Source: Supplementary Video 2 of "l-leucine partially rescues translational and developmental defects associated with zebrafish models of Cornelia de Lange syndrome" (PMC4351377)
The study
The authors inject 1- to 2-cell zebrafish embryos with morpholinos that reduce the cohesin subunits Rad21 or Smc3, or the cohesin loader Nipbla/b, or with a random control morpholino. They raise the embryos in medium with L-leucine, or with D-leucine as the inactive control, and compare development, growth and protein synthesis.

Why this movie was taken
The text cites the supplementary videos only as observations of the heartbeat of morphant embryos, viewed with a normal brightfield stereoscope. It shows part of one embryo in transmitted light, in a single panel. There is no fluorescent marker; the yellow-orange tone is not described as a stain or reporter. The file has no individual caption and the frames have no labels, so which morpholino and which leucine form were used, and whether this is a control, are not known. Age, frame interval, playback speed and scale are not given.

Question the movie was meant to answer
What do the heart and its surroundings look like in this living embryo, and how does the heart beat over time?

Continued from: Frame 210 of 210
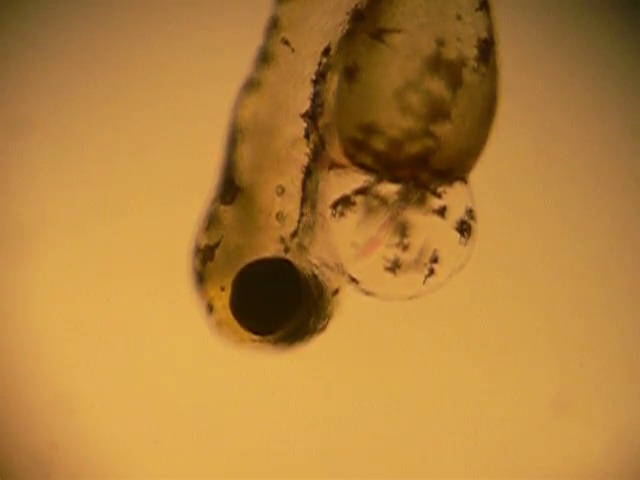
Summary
In a zebrafish embryo, venous blood crosses the yolk into the atrium, passes to the ventricle and is pumped toward the gill arches and head; pacemaker cells at the inflow normally time each beat. In this embryo, clear fluid already balloons the pericardial sac at frame 1. The heart lies inside as a thin, nearly straight tube: a blood-filled spindle toward the head, presumably the ventricle, a pale waist, and a dusky reddish segment running to the yolk, presumably the atrium. From frame 1 to 210 neither chamber visibly fills, empties or alternates with the other. The ventricle looks redder just after frame 1 only because the image settles. Small later changes come from flicker, slow shading and drift of the whole embryo, most plainly in frames 93–99 and 126–140, when head, yolk, sac and heart move together. The oedema and the red patch on the venous side persist without visible change. Time is known only by frame number.

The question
The movie clearly shows the surroundings: a severely swollen pericardial sac, a large remaining yolk and a narrow, unlooped-looking, blood-containing heart. For the beat, its answer is that none can be resolved. Two other embryos from the same paper, one of them also severely oedematous, beat about every 11–12 frames; at that pace, and if filmed at a similar rate, 18 to 20 beats should have fallen in these 210 frames. A rhythmic change of about 5% in ventricle size, or a single brief contraction of about 20%, should have stood out. The heart is therefore probably arrested, or moves less than this. A smaller flutter, or motion along the line of sight, cannot be excluded. Forward circulation is not seen, but small vessels are not resolved. The treatment, age and any anaesthetic are unknown, so the movie cannot assign this heart to cohesin or Nipbl loss, or show any effect of leucine.

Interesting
The swelling is conspicuous around the heart, while the visible yolk and head show no comparable clear fluid. This could mean a local cardiac or pericardial fault rather than general failure of water balance. My confidence is low to moderate, since part of the body is out of view. Imaging whole siblings and raising some in isotonic medium would test it.

The heart is both motionless and nearly straight. Lack of a beat alone may not explain the shape, because silent heart mutants, which never establish a heartbeat, still loop (PMC406391). Zebrafish embryos lacking Nipbl often fail to loop the heart normally (PMC3201913), but this embryo's treatment is unknown and oedema could also have stretched a looped heart. I am fairly sure of the shape, not of the cause. Following myl7:GFP hearts from before oedema appears would give the order.

Red blood fills the ventricle although no beat is seen, and a red patch persists where yolk meets trunk. Red cells have probably made haemoglobin, and those in the ventricle probably arrived during earlier beating or by slow passive filling, so this heart may have stopped late rather than never started. My confidence is low. Filming gata1:dsRed cells and heart calcium from the first day onward would show when flow stopped, and whether electrical activity outlasts contraction.

